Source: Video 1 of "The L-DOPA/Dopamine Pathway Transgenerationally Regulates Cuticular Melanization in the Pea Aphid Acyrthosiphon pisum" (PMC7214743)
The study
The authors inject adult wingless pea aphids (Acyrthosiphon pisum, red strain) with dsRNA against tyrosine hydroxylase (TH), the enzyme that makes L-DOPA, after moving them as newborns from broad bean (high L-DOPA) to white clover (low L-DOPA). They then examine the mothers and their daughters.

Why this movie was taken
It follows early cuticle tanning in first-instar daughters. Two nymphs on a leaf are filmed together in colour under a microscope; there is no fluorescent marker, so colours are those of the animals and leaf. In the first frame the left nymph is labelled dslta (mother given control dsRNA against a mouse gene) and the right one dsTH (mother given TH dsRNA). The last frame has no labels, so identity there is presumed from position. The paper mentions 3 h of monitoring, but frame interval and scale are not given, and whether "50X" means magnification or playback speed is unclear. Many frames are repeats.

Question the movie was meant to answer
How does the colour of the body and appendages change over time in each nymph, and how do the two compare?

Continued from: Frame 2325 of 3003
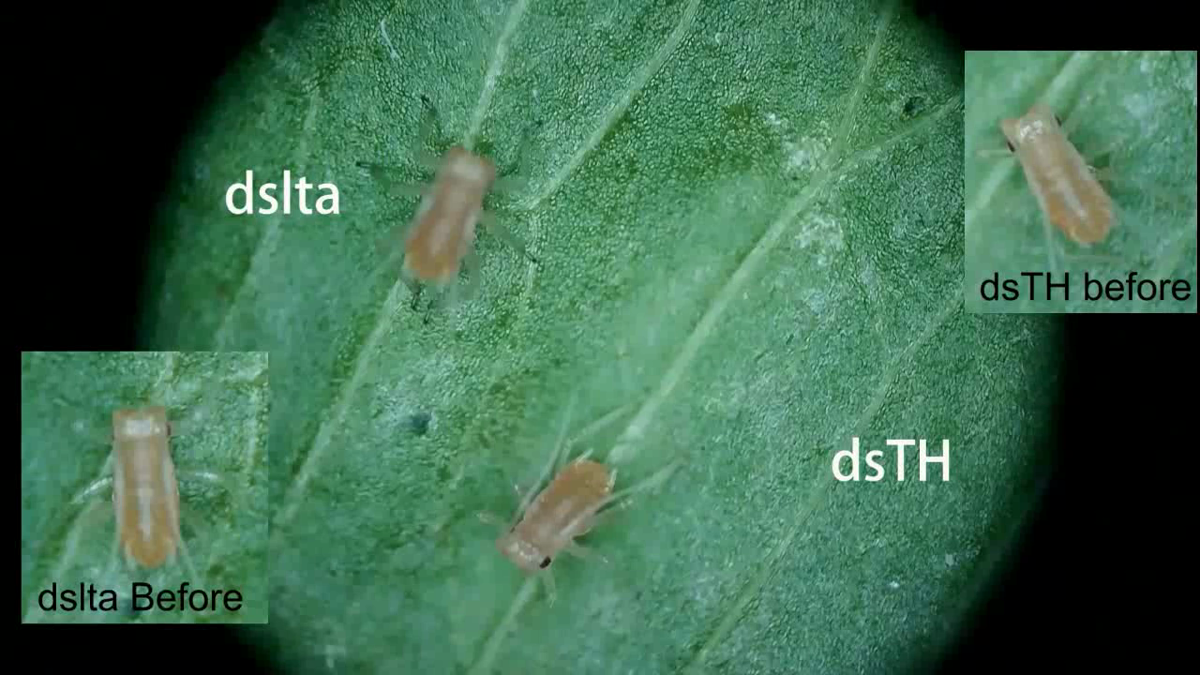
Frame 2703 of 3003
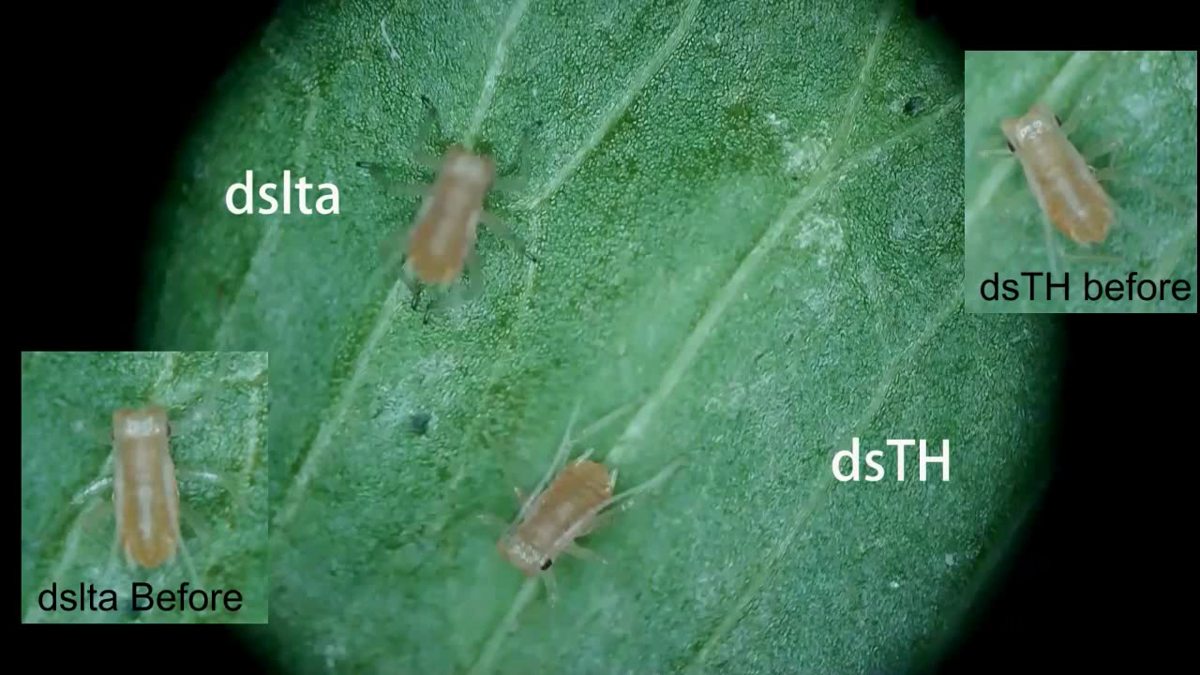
Neither daughter visibly tans further, and both remain settled. The control's outer leg segments are still darker than the leaf beneath them, as expected of cuticle containing light-absorbing melanin or quinone-derived pigment. The dsTH daughter's long hind-leg segments and swept-back antennae are still paler than the leaf, so their cuticle mainly transmits or scatters light. This opposite contrast, on the same leaf and in the same view, is hard to explain by illumination. It remains consistent with TH-limited catecholamine supply in the leg epidermis, though younger age is not excluded and her leg tips are still poorly resolved.

Both trunks stay orange. The dsTH daughter makes at most a slight antennal adjustment and does not leave the vein, which fits probing or rest, but feeding is not shown. Repeated frames could account for much of this stillness, so the lack of change cannot distinguish halted pigment formation from too little elapsed time.

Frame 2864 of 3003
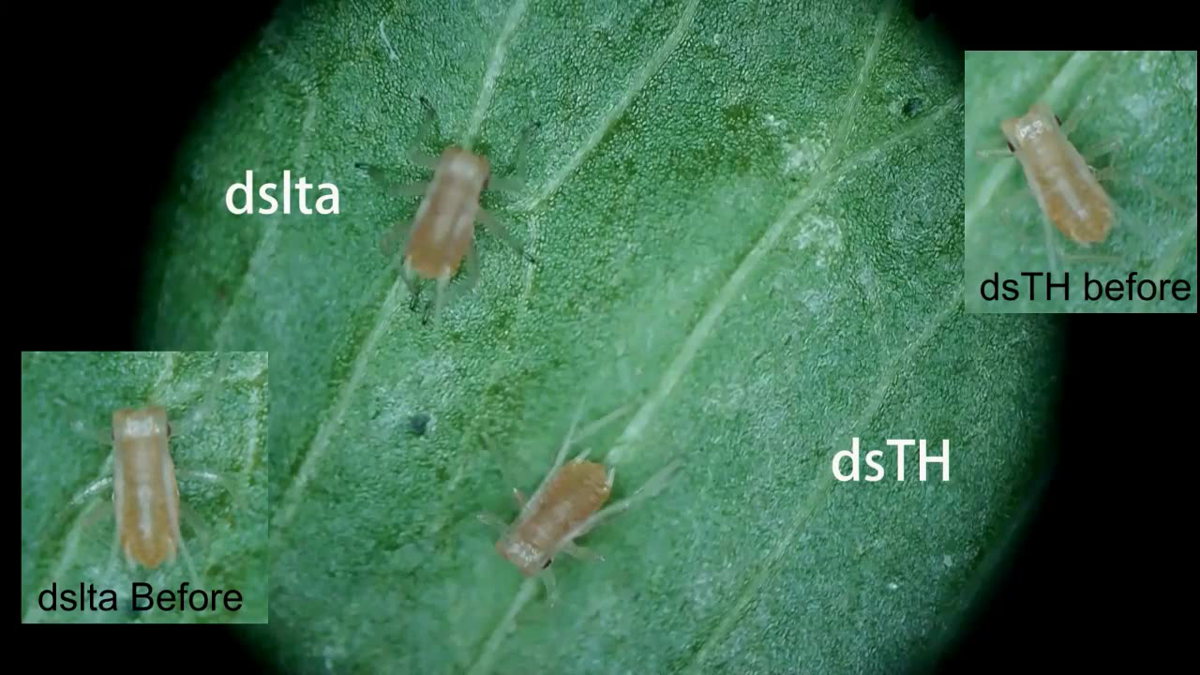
Leg tanning still does not advance visibly, but late in this stretch the control daughter shifts her abdomen slightly while her feet stay planted, and brings one antenna back over her trunk. It runs as a pale line past her abdomen tip, among the dark leg ends behind it. The pale shafts of her cornicles also become easier to see.

With focus on the leaf surface, neither her antennal joints nor her cornicle tips can be judged here, so this blurred paleness does not mean the pigment seen there earlier has gone. Dark leg ends beside pale shafts still fit regional deposition or oxidation of catecholamines, with small sites darkening ahead of the rest of the cuticle.

The dsTH daughter's long leg segments and cornicles remain pale, still consistent with limited TH or younger age. She stays beside the vein, making only a small antennal adjustment. Both trunks remain orange.

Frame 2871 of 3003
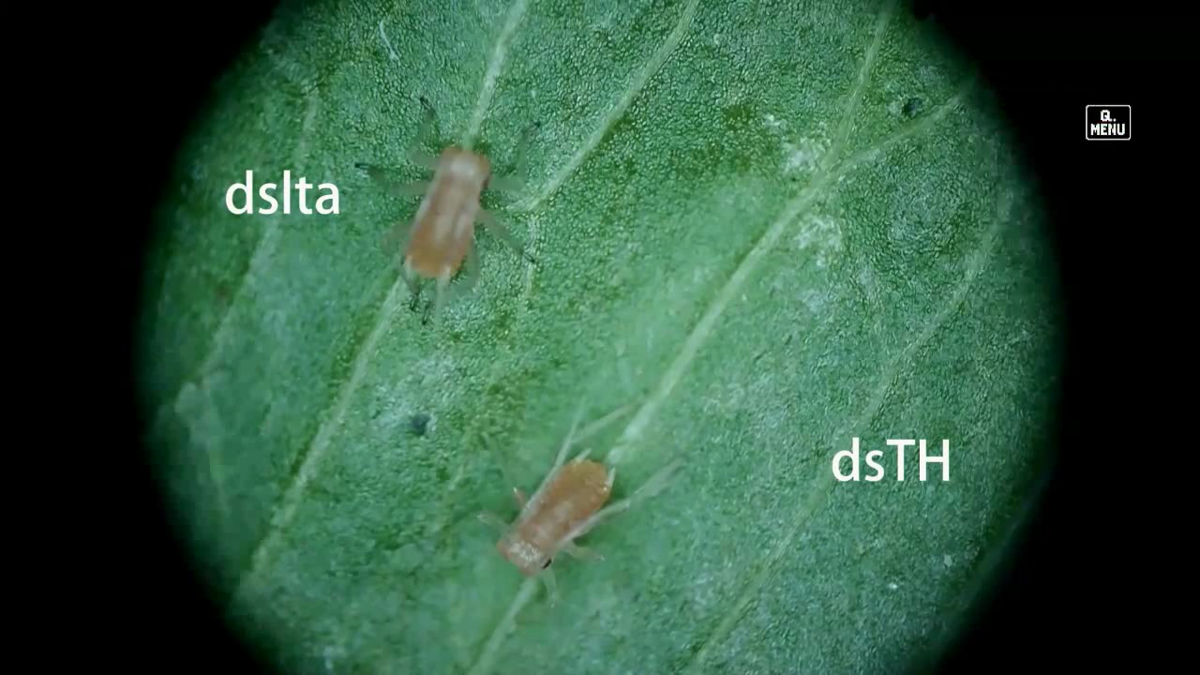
Neither daughter changes over these few frames. Both hold their pose, and the control's leg ends stay dark while the dsTH daughter's long hind-leg segments and antennae stay pale beside the vein. Trunk colour is essentially the same as the "before" views are removed, as expected if it comes from carotenoids beneath the cuticle and does not follow appendage tanning.

Without those views, the scene compares only the two daughters' present states. The pattern still fits catecholamine-derived pigment deposited regionally in the control's leg epidermis, with too little TH-derived precursor in the dsTH daughter's. Younger age in the dsTH daughter remains an alternative, and her leg tips are still too poorly resolved to exclude a trace of pigment.

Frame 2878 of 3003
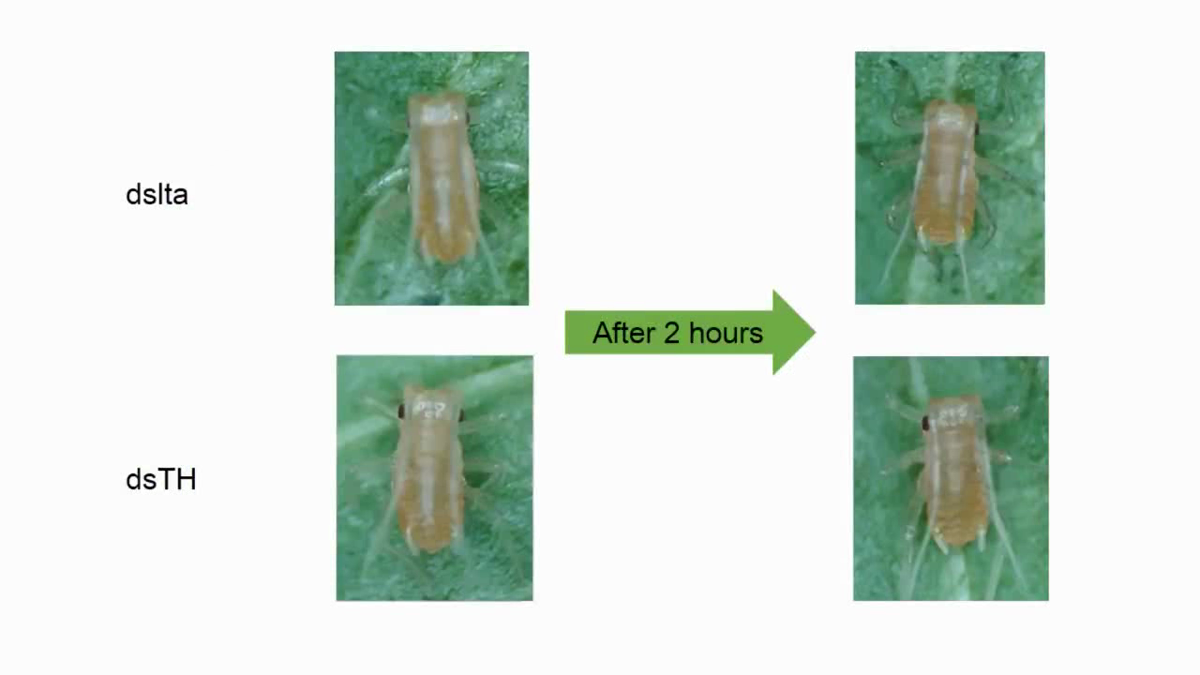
Over an interval the authors give as two hours, the control daughter's appendages have gained visible pigment in the cuticle, while the dsTH daughter's have gained little or none. These are selected stills, so they show the net outcome and not new tanning or movement. The control's legs go from glassy to grey-outlined with dark ends, her swept-back antennae carry narrow grey bands, and her cornicles are pale-shafted with dark tips. The dsTH daughter's antennae lack such bands, her cornicles are pale to the tip, and her fore- and mid-leg ends, clearer here than before, look pale, though her hind tips remain unclear. Legs, antennal joints and cornicle tips therefore all separate the two animals, as expected if TH supplies pigment precursors to each site.

The two "after" stills are probably not simultaneous: the control's reproduces her pose near frame 1680, the dsTH daughter's her pose near frame 2790. If the film runs in order, the dsTH daughter had longer to tan and still stayed pale, which strengthens the contrast but makes the shared label imprecise. Both trunks stay orange. Younger age, or delay instead of lasting block, remains possible with one animal per treatment.

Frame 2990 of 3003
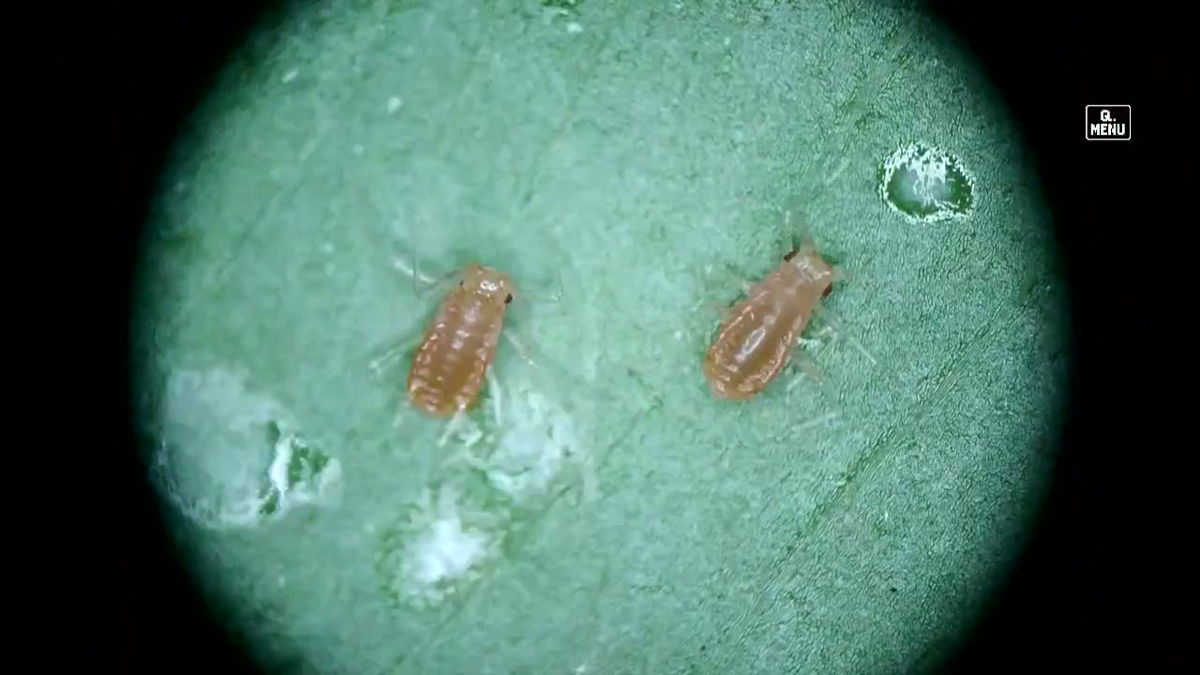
The marked stills place the control daughter's pigment at four kinds of site: a foreleg end, a mid-leg joint, an antennal joint, and the rear, where the ring takes in dark cornicle tips as well as hind-leg ends. Pea aphids commonly darken at such sites, so the epidermis there probably deposits or oxidises catecholamines earliest. The dsTH daughter's marked foreleg, antenna and cornicle tip stay pale or only faintly grey, consistent with limited TH-derived precursor, delay or younger age. In another true bug, TH knockdown removes black pigment and leaves yellow intact (PMC6600426), a similar split between tanned sites and trunk colour.

The closing wide view is not a later state of these daughters. The leaf, droplet and poses match the opening of the companion second-instar movie, so it shows two nymphs filmed at a later stage. Their stouter, redder bodies therefore fit a different instar, and their largely translucent legs cannot be read as pigment loss in the first-instar control. Pale legs in both would fit soft cuticle soon after a moult, but the moult itself is not seen.

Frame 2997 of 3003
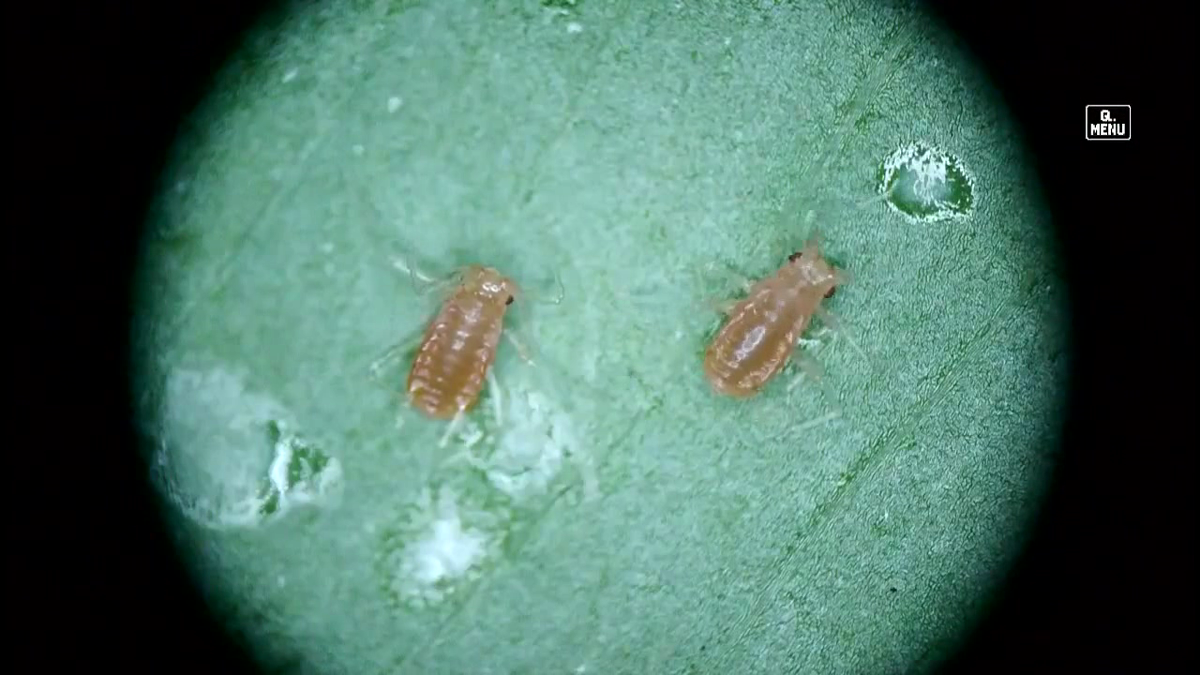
One second-instar nymph makes a small body adjustment, a few percent of its length, while the other keeps its trunk in place with at most slight appendage movement. The moving nymph's head shifts slightly and its legs stay splayed. A fine pale line ahead of it, probably an antenna, reaches toward the nearby droplet. Forward-held antennae fit sensory sampling during walking or site searching better than the swept-back posture seen during settled periods, though contact with the droplet is not clear.

Tanning does not change: the visible leg segments of both animals are pale and both trunks remain orange-red. Cuticle pigment would not be expected to build up over so few frames. Because this clip leads into the separate second-instar recording, its similar-looking legs say nothing about the first-instar outcome. Neither nymph is labelled, so treatment is presumed only from position. In that companion movie the left nymph's legs, an antenna and cornicle tips later darken while the right nymph stays paler, the difference expected if left is again the control.

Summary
Epidermal TH makes L-DOPA from tyrosine. In insects generally, the derived catecholamines are secreted and oxidised in the cuticle, where they crosslink proteins and can form pigment. At frame 1 both daughters have pale long leg segments, dark eyes and orange trunks, a colour probably coming largely from carotenoids beneath clear cuticle. The control's (dslta) hind-leg ends are already dark by about frame 13, so the baseline is not equal.

The control's outer legs deepen modestly by about frame 350, then hold steady; the darker look after about 1765 is a focus change. Faint gaps along her antennae by 757 resolve into grey bands at 1669–1759, when her cornicle tips are also dark. The dsTH daughter's appendages remain pale, as expected if reduced TH limits precursor supply. After both walk early, she relocates again before frames 757 and 1394, then stays beside a vein, while the control keeps her site.

Stills at frame 2878, labelled two hours apart, show pigment gain in the control's legs, antennae and cornicle tips and little or none in dsTH. The control's "after" still matches her pose near frame 1680, the dsTH one near 2790. The closing view (about 2989 on) is the opening of the companion second-instar movie, not an outcome for these animals. Time is too uncertain for a tanning rate.

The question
Largely answered for this pair. The control's leg ends, antennal joints and cornicle tips are dark, while the dsTH daughter's matching parts stay pale or faintly grey. Frames 757, 1016 and 1669–1759 show the difference live; the stills at 2878 onward show it best, and the later dsTH still makes the contrast stronger. Both trunks stay orange through 2871, so body colour does not separate them.

This fits reduced TH slowing or preventing early appendage tanning. With one nymph per treatment, unmatched known ages and a control already dark at some leg ends, the movie cannot exclude a younger dsTH daughter or separate delay from lasting block. Her hind leg tips are unclear.

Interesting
1. Control pigment is regional: leg ends, leg and antennal joints and cornicle tips darken while leg bases and cornicle shafts stay pale. The epidermis there may express TH, transporters or oxidases earlier. The pattern is fairly secure, the mechanism a guess. In situ hybridisation for TH and laccase2 in timed nymphs would test it.

2. The dsTH daughter relocates twice after settling, whereas the control stays. Dopamine is also a neuromodulator, so reduced TH could alter settling or feeding, but site quality, disturbance or chance could explain this. Confidence is low. Blinded tracking of many age-matched nymphs, electrical recording of probing and neural dopamine measurements would help.

3. The dsTH daughter walks on visibly pale legs, so dark pigment is not needed for basic locomotion. Colourless crosslinking may suffice, or residual TH may support it. The walking is certain, cuticle stiffness unknown; in an assassin bug, TH knockdown reduced leg sclerotisation as well as pigment (PMC6600426). Leg-bending tests and measurements of cuticular N-acetyldopamine and N-β-alanyldopamine products would distinguish pigmentation from hardening.

